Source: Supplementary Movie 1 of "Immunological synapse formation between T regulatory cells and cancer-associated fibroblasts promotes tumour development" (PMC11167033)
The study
The authors isolate cancer-associated fibroblasts (CAFs) from mouse tumours and test whether and how they interact with regulatory T cells (Tregs), using co-culture, imaging and mouse tumour models.

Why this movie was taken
It is the with-antigen condition of a live co-culture; a companion movie shows the same without peptide. CAFs, from day 15 mouse tumours, were left to attach overnight in chamber slides. Tregs (CD4+CD25+GITR+Vα2+Vβ5.1+), sorted from OTII mice, whose T cell receptor recognises the ovalbumin peptide OVA323-339, were then added at a stated ratio of 1:4 with that peptide. The image is a single greyscale panel with no fluorescent marker described; cells are not labelled in the frames. For tracking, Tregs were taken as objects about 8 µm across. Methods give one image every 5 min for 7-8 h at 37 °C; the file has 84 frames, played at 4 frames per second, with no printed clock. Scale bar 100 pixels; its length in µm is not given.

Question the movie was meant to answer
How do Tregs move relative to the CAFs, and what contacts, if any, do they make, when the peptide is present?

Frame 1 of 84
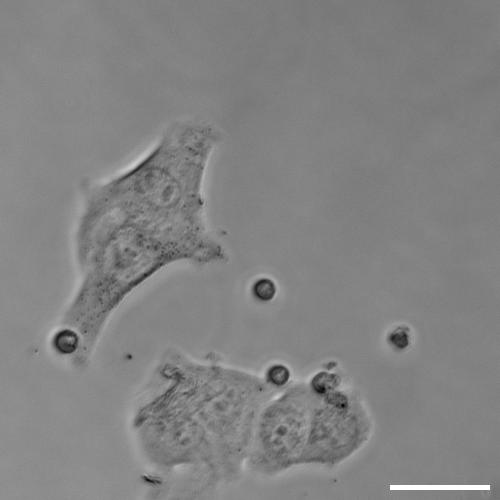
Two cell types share this dish: fibroblasts from a mouse tumour, and regulatory T cells whose OTII receptor recognises OVA323-339 only when an MHC class II molecule displays it. Mouse T cells make little or no class II themselves, so the CAFs are the likeliest presenters, if they carry it; added peptide can load onto surface class II without being processed. In other systems, T cells crawl and scan by brief touches, and receptor engagement makes them slow down, flatten and hold on to the presenting cell. The experiment asks whether Tregs treat CAFs this way.

The CAFs are already well anchored: they lie flat, with visible nuclei and nucleoli, and the upper group pulls its edges into concave arcs between adhesive extensions, as contractile fibroblasts do. It contains at least two nuclei, so it is either abutting cells or a multinucleate one. The small, compact cells fit Tregs by size. They are round and unpolarised, as if recently settled and not yet crawling. One sits at the tip of the upper CAF's tail, one at the lower group's margin, and one lies free between. The irregular bodies on the lower group and to its right may be Tregs changing shape or dying cells. One frame cannot separate chance settling from adhesion.

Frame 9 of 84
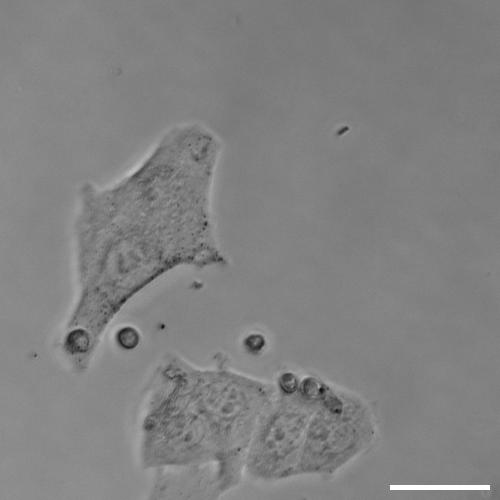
Over about 40 minutes, the lymphoid cells have split into those held by CAFs and those carried past them. The free round cell and the irregular one to its right move about six cell diameters in the same general direction as the loose debris. Neither develops a clear leading edge, so flow in the medium probably carries them, not crawling or attraction.

The two cells at CAF margins instead edge about half a diameter inward, against that drift, until they overlap the CAFs. Their interiors become more visible and their outlines less bright, consistent with early flattening. Adhesion, probably through integrins, must be resisting the flow; T cell receptor signalling could strengthen it, but these frames cannot show that.

The upper irregular body on the lower group repeatedly elongates and rounds up while staying anchored, so it is most likely a live Treg probing the CAF surface, not a dying cell. Its dark, granular neighbour remains ambiguous. The CAFs largely hold their shape.

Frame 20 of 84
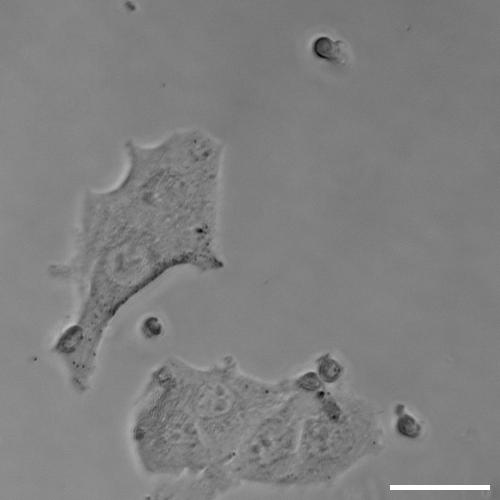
The Tregs holding onto CAFs are staying but not settling: over about 55 minutes they keep crawling and reshaping on the spot. The Treg at the upper CAF's tail goes from round to elongated, with a pointed protrusion, yet moves less than a diameter. The pair on the lower group stretch, round up, separate and touch again, both ending at the CAF margin. The early flattening noted before has therefore not become a fixed, spread contact; this looks more like tethered probing, through integrins, T cell receptors or both. Their dark neighbour barely changes.

The free round cell stays round and drifts out of view, so proximity alone did not retain it. The irregular free cell, which I read as carried by flow, slows beside the upper CAF and hovers within about a diameter and a half, without clear contact. A loose fragment in the same gap stops its earlier course and turns back, so the local drift is probably slackening and reversing; a weak grip on the substrate is possible but not needed. Two newly arrived cells, away from CAFs, also extend protrusions, so shape change does not require visible CAF contact.

The upper CAF retracts one edge into a new arc, showing its own contractility.

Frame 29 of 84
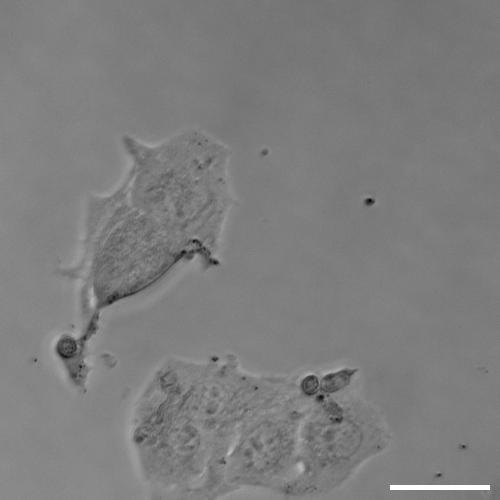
The upper CAFs are contracting, and this tests how the attached Treg is held. The tail thins slowly, then within the last 10 minutes collapses to a beaded strand while its tip stays anchored. Actomyosin pulling against that adhesion would explain this. The lower cell body thickens into a smooth oval and its nucleus and nucleoli fade from view; simple retraction or early mitotic rounding could do this, but no chromosomes are visible. A seam now separates it from its neighbour, which corrects the first note: these are probably two abutting CAFs, not one multinucleate cell.

The Treg rounds up yet stays on the anchored tail tip instead of following the cell body, so its grip is local, on CAF membrane or the substrate beside it. On the lower group, the pair also remains, one round, the other elongated with its point directed off the CAF.

The cell hovering in the gap moves off along the upper CAF's concave edge, roughly back toward the side it came from, then passes this CAF and leaves. Nothing held it firmly, and a reversed drift probably carried it. Only CAF-associated cells remain.

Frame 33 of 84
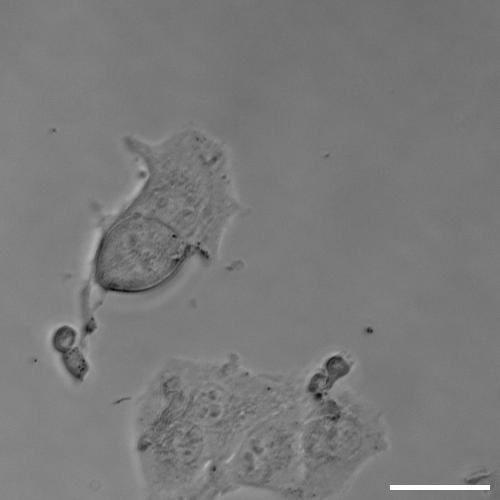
The lower CAF of the upper group is rounding up, and mitosis now explains this better than simple retraction. Over 20 minutes it shortens from an oval into a smooth dome with a sharp edge, and its thin outer sheet withdraws, the last corner going in the final five minutes, yet narrow strands stay anchored, like the retraction fibres of dividing cells. Cortical actomyosin and swelling pressure would drive this, but I cannot resolve condensed chromosomes. Its neighbour stays flat.

The Treg beside the tail goes from round to pointed and back twice without leaving, even as the CAF body pulls away. The tail's end compacts into a granular oval joined by little more than a thread, either because tension is lost or because it is a separate small cell.

On the lower group, the pair swing their outer ends while their bases stay beside the dark body, then press together. This supports tethered probing, now including contact between the two presumed Tregs; neither spreads over the CAF.

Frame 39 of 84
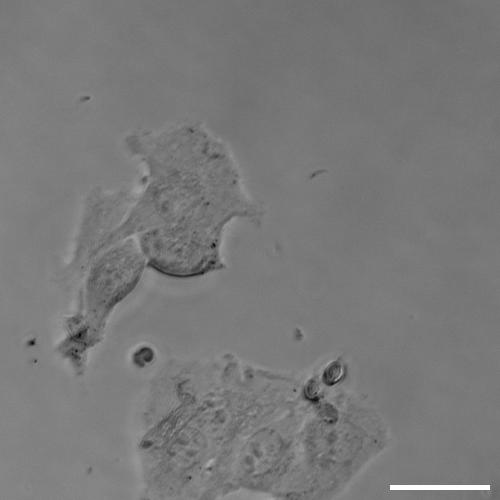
The CAF in the upper group has divided, confirming that its rounding was mitotic. The dome elongates and shows dark bands lying across its long axis, then within one five-minute interval a furrow separates it into two daughters, as expected of an actomyosin ring. Just after, each daughter contains dark material, clearest as a band in the one nearer the tail, so these are probably the separating chromosome sets. Over the next 20 minutes the daughters flatten; the one nearer the tail sends a broad process along the mother's old strand to its anchored tip. In other cells, daughters respread along retraction fibres into their mother's footprint [PMC7614879]. A thin sheet also spreads beside it, from this daughter or the flat neighbour.

The tail-tip Treg stays throughout, changing from round to bent to pointed. As the daughter's process arrives, the granular oval flattens into a thin granular sheet joined to it, so the oval was probably the mother's retained tail, not a separate cell; the Treg is briefly hard to distinguish from it. Its hold therefore outlasts division, and contact with the CAF body is probably renewed. A new round cell passes close to this site but moves on, so passing close does not guarantee capture. On the lower group, the pair keep parting and touching without leaving; their dark neighbour now looks like a smoother oval, making a live cell more plausible.

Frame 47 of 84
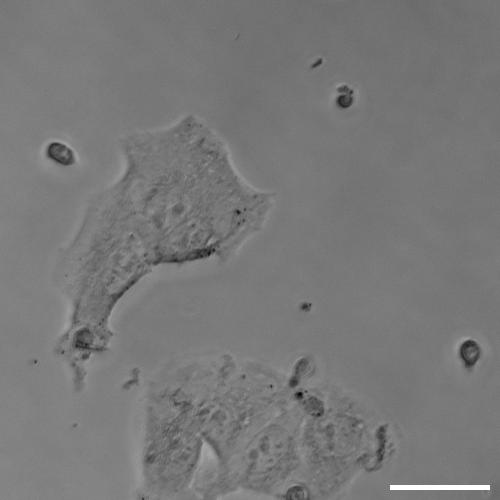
CAF-associated Tregs are held reversibly. One of the pair on the lower group disappears from its site within five minutes, and an irregular cell of similar size appears in the open gap in the same interval and moves off in the general direction of the drift. It is probably the same Treg, detached, so the earlier tethering was not permanent. Its partner stays, round at first, then stretched outward on its own narrow, dark foot, as expected of a motile cell anchored at one small point. A separate dark knob beside it does not move with the Treg and belongs with the dark oval. The tail-tip Treg is distinguishable again, sitting at the end of the daughter CAF's process, where it remains. Several free cells pass both groups without holding on, one changing shape as it goes; a dark elongated body caught at the lower group's margin could be a cell or debris.

The daughter CAFs finish respreading after division: nuclei reappear, the domed edge flattens and draws inward, and a thin sheet fills the neighbouring bay. In the lower group a wedge-shaped gap opens, probably as contractile CAFs pull apart.

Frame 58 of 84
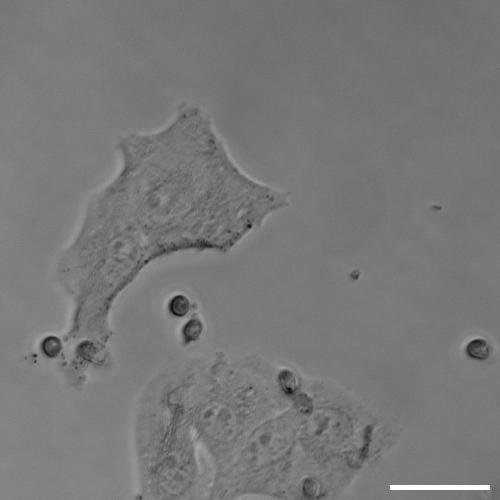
The CAF-associated Tregs stay mobile yet held for another 55 minutes. The one on the daughter CAF's process switches between round and pointed and ends with a thin, flattened side, but never leaves the tip. On the lower group, the remaining Treg of the earlier pair swings outward and back twice, then presses against the dark knob beside the oval body. A third round cell, at that group's far margin, also persists and shifts slightly inward over the CAF.

One compact cell well away from any CAF also keeps its position for about the last 40 minutes while others drift by. The substrate alone can therefore probably retain a cell, so retention is weaker evidence for a CAF-specific, peptide-driven contact than I implied.

Two new cells move together between the CAF groups, one briefly pointing a tip toward the lower margin without being held; they may adhere loosely to each other. Another round cell has just arrived beside the tail-tip Treg, too recently to judge. The upper CAF draws its loose sheet into taut arcs, consistent with continuing contractility.

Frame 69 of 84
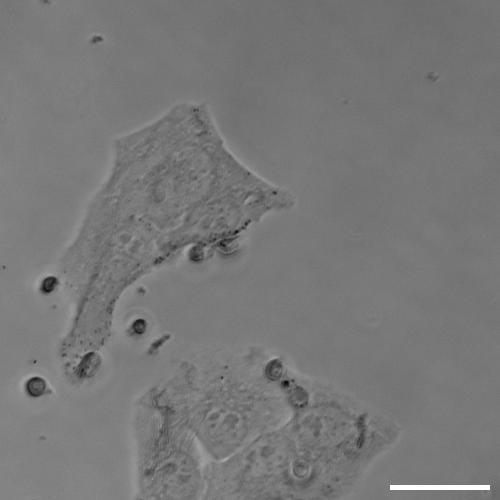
The drift now delivers two Tregs to a CAF, which keeps them. The pair between the groups reaches the upper CAF's concave edge within about 20 minutes. One overlaps the margin first and the other follows within five minutes; both then stay for at least 30 minutes, changing from round to irregular. Flow probably brought them and adhesion stopped them, but whether integrins alone or peptide-bound class II did so cannot be told.

Capture remains selective: the cell that had just arrived beside the tail-tip Treg leaves along the CAF's flank without holding on. The cell retained away from CAFs has also left within about 20 minutes, so substrate holding was temporary, which partly restores the case for longer retention at CAFs.

The established Tregs remain mobile at their sites. The third one on the lower group moves about a diameter inward and becomes a pale ring, perhaps flattening over or slipping under the CAF. Around it the CAFs rearrange their borders: the wedge-shaped gap shrinks but does not close, while a sharp new seam opens from its lower end up to the dark oval body. Probably contraction is parting two neighbours along one border as the other gap narrows.

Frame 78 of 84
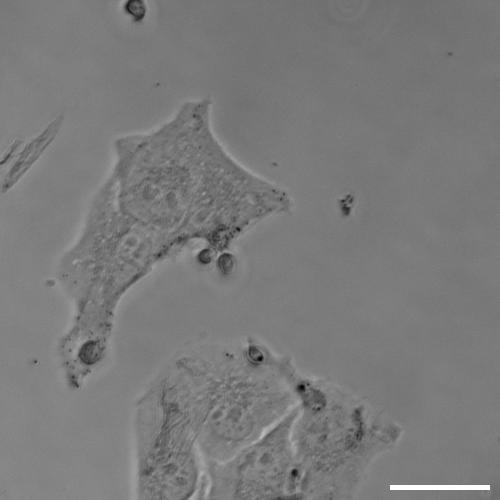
The Tregs at CAFs stay near their contacts but shift grip. On the upper CAF's concave edge, the larger round cell swings on and off a dark granular patch, while a smaller free cell joins from the gap within about 25 minutes and holds. The patch may be the other member of the earlier pair, flattened or breaking up, or bunched CAF margin. Two other round cells travel along this CAF's outer flank and leave, so capture remains selective.

The tail-tip Treg reshapes, then rounds and sits about half a diameter inward over the process, favouring a hold on CAF membrane rather than on the dish.

On the lower group, the outer Treg leaves its place beside the dark knob. Within five minutes its elongated body lies beyond the margin, with at most a pointed end near the CAF; it then rounds up, elongates back onto the margin and settles about a diameter from where it began. Whether it let go briefly or swung on a thin tether cannot be told, but it regains the CAF instead of drifting off. A new seam opens between two CAFs as the pale-ring cell there shrinks to a small dark body, perhaps wedged between them or dying.

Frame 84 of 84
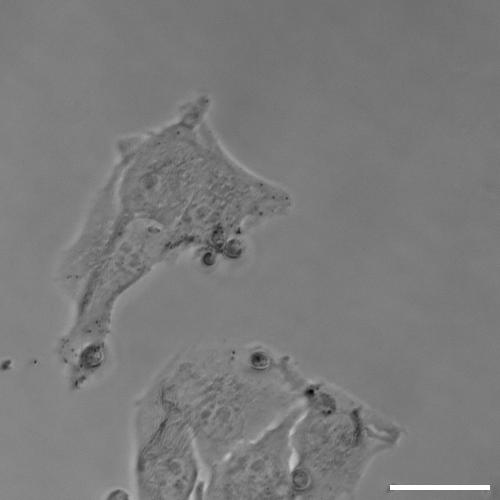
The Tregs at CAFs are still crawling at their contacts as the recording ends, not locked into spread, stationary ones. Over 30 minutes the outer Treg on the lower group moves about a diameter inward over the CAF, elongates, returns to project past the margin and rounds up there again, so it is exploring CAF surface. The pale-ring cell regains its round outline within five minutes and keeps it, so my suggestion that it was dying now looks unlikely. On the upper concave edge, the two round cells part and press together beside the granular patch, which now looks more like a third compact cell.

The upper CAFs tighten: one corner narrows to a stalk and the seam between cells sharpens, probably through actomyosin contraction, yet the tail-tip Treg stays on its process.

That site has kept a Treg for nearly seven hours, apparently the same one, though it was briefly hard to distinguish. This supports durable but mobile Treg–CAF contact; only the peptide-free movie can test whether antigen causes it.

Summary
CAFs form a contractile, adhesive surface on which small cells, Tregs by size, are held yet stay motile. From the first 40 minutes, cells at CAF margins edge inward while free cells drift past, probably carried by flow, whose direction turns within the first two hours. The held cells repeatedly round up, elongate and swing about small attachment sites; none spreads into a fixed, flat contact. One probably detaches from the lower group between about 3 h 15 min and 3 h 20 min, so holding is reversible.

The CAFs remodel beneath them. An upper CAF collapses its tail by 2 h 20 min, rounds up, divides at about 2 h 50 min, and its daughters respread by 3 h 50 min. A Treg stays at the tail site throughout. From about 5 h, a drifting pair is held at the upper CAF's concave edge, and another cell joins by about 6 h 5 min. Lower CAFs part along new seams in the last two hours. At 6 h 55 min, Tregs remain on both CAF groups, still changing shape. Integrins, peptide–MHC class II recognition or both could supply the adhesion.

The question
With peptide present, Tregs make direct contacts with CAFs that can last hours but stay mobile, with local crawling and shape changes instead of a complete stop. Many other cells pass without holding on, and I see no convincing directed migration toward CAFs. Frames 1–84 show the tail-tip contact, frames 40–41 a detachment, and frames 60–84 capture at the concave edge.

The movie answers the question partly. Contact and retention are clear, but cells are unlabelled, identity at the tail tip is briefly uncertain around frame 39, and one cell also held to the substrate for about 40 minutes. In the peptide-free companion movie, a similar small cell stays at a CAF margin for all 84 frames, also reshaping, so a long, mobile contact does not by itself require added peptide. One field of each cannot show whether peptide makes such contacts more frequent, longer or stronger.

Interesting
First, a Treg stays at the tail while its CAF rounds, divides and sends a daughter process back to the anchored tip. Adhesions kept through mitosis may preserve both the daughter's route, as retraction fibres do in other cells [PMC7614879], and the Treg's contact. I am confident of the division, moderately of continuous Treg identity. Labelled Tregs with CAFs expressing membrane and paxillin reporters would test this.

Second, Tregs gather at CAF margins and touch one another; the late cluster forms beside cells already held. Edges may simply catch drifting cells, or concentrate ligands, or held Tregs may recruit others. The pattern is clear but the numbers are small. Tracking without flow, with LFA-1 or class II blocked, would separate these.

Third, a round cell on the lower group moves inward, becomes a pale ring, shrinks, then regains its outline near a seam between CAFs. It could lie over, under, between or even inside CAFs. I am unsure which; confocal stacks with membrane labels and a viability dye would show its position and health.

